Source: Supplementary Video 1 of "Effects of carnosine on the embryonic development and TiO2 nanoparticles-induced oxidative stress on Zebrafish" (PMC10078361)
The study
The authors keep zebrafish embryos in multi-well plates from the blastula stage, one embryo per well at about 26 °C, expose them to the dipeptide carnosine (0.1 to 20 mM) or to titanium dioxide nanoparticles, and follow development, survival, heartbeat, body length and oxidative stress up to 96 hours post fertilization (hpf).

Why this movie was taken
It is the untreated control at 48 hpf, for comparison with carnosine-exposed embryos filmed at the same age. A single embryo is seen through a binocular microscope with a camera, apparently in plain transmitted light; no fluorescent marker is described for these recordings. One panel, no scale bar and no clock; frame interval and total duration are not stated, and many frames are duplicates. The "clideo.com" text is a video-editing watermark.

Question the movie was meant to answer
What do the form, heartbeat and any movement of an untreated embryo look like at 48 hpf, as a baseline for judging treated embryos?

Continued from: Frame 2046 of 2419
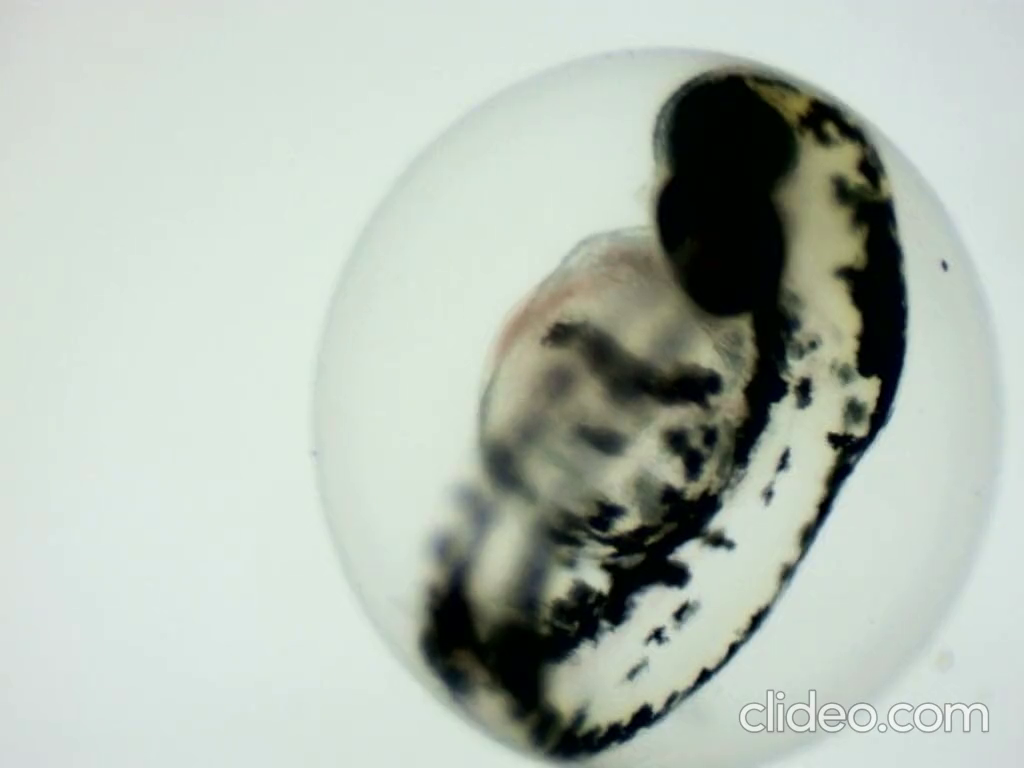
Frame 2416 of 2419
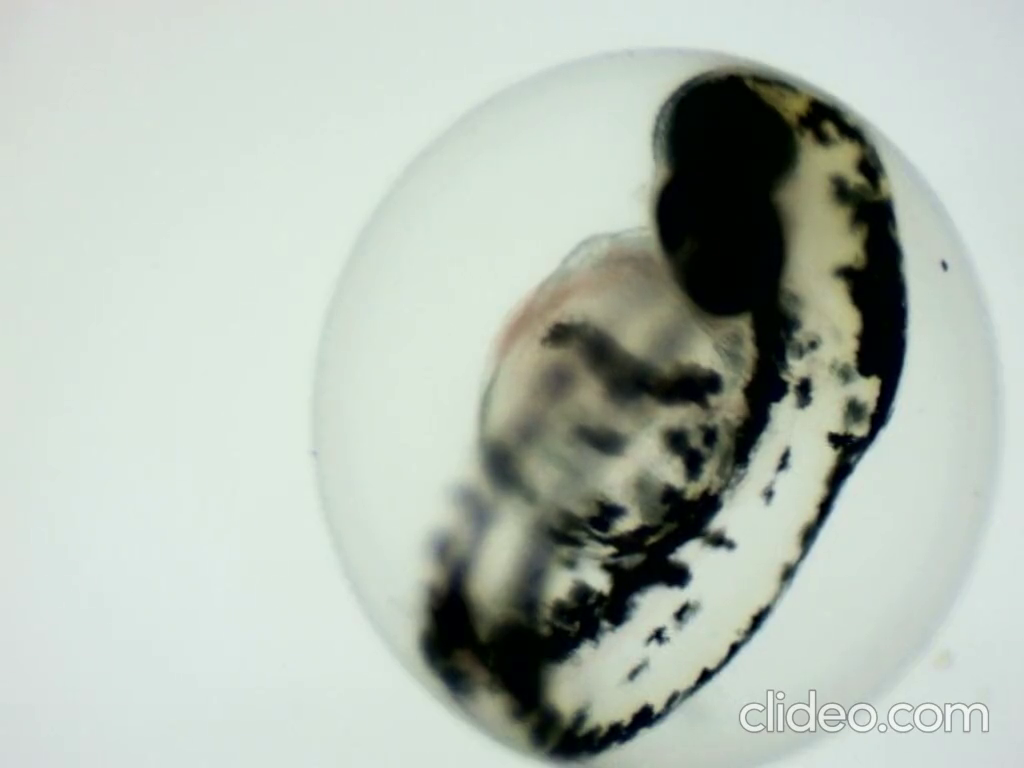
The heart is still pumping at the end of the recording, with no visible decline in filling or emptying. Red cells again form a long band from the yolk margin toward the heart, with only thin tint near the head, so the previous and current frames catch nearly the same refilling phase many beats apart. In the latest beat the band reached toward the heart, broke as a compact pool formed beyond a pale gap, and the pool then shifted headward and thinned as the band rebuilt. A cycle takes 19.3 frames, about 2% longer than at the start, which fits nearly stable pacemaking and net flow from atrium to ventricle, although chamber walls and the atrioventricular canal remain unresolved.

No blood has backed up in the inflow and no oedema is evident. The embryo remains in its chorion with its trunk curled, having crept outward at mid-trunk by about 1.5% of the chorion's diameter since the first frame, and I saw no twitch. As a control, it offers steady circulation and a quiet trunk; comparing heart rate with carnosine-treated embryos would still need the true frame interval and more embryos.

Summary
This unhatched zebrafish embryo circulates blood while its trunk muscle stays quiet. Red cells, visible by their haemoglobin tint, return along the yolk margin and enter the heart beneath the head. In each beat the venous band lengthens, a compact pool breaks away on the yolk side of the heart, and the pool moves headward and thins as the band rebuilds. This probably shows the atrium filling, emptying into the ventricle and refilling, although chamber walls remain unresolved. The cycle repeats throughout the recording, about 126 times, at 19 frames per beat, lengthening only about 2% (18.9 to 19.3), consistent with nearly stable pacemaking. Blood did not back up, and no oedema appeared.

The body does not quite hold its place. Trunk melanophores drift about 1.5% of the chorion's diameter away from the yolk, about twice as fast in the first half as in the second, while the outer yolk margin edges the opposite way and the chorion stays fixed. The embryo therefore slowly rolls or loosens its curl inside the capsule. No abrupt jump occurs, so a large trunk twitch is unlikely anywhere in the recording. Real times are unknown.

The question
Partly answered. Form is clear in frame 1: opaque pigmented eyes, spread melanophores, a clear trunk curled around the yolk, and no obvious oedema. The folded tail, partly hidden heart and chorion prevent a full check for defects or a length measurement. A regular heartbeat is established by the repeating split and continuous blood states, from frames 1–21 to frame 2416. Its rate is not: if playback were real time at 30 frames per second, it would be about 94 beats per minute, within the 90–120 of untreated embryos at this age in one study [PMC2773122] but below the 120–180 quoted in another [PMC10747588]. Movement is limited to a slow drift and a slight heartbeat rocking, without visible coiling. One embryo cannot show the normal range among controls.

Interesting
First, the embryo shifts slowly within its chorion: trunk and yolk margin move in different directions, and a yolk melanophore patch overlaps its neighbour by frame 1651, as expected of a roll. Passive settling is likelier than melanophore spreading, because individual melanophores keep their shapes. The drift is certain, its cause is not. Filming anaesthetised embryos would help separate settling from muscle action.

Second, blood enters slowly and leaves quickly. Averaged over the recording, tint at the atrial end takes about 14 frames to build and 6 to clear, while nearest the head it appears in about 7 and fades over 12. This fits slow atrial filling and fast contraction. Confidence is moderate, because duplicated frames blur timing. High-speed imaging of myocardial and red-cell reporters (*myl7*, *gata1*) would measure it.

Third, the heartbeat gently rocks the body. Yolk pigment, the eye and, more weakly, the trunk sway with the blood-tint cycle, whereas the chorion shows no such movement, so an artefact of the whole image is unlikely. Confidence is high for the shared rhythm and moderate for the cause; briefly stopping the heart should abolish it. The slight lengthening of the cycle could be true slowing, for example from a temperature change, or a flaw of frame timing; a recording with time stamps would decide.

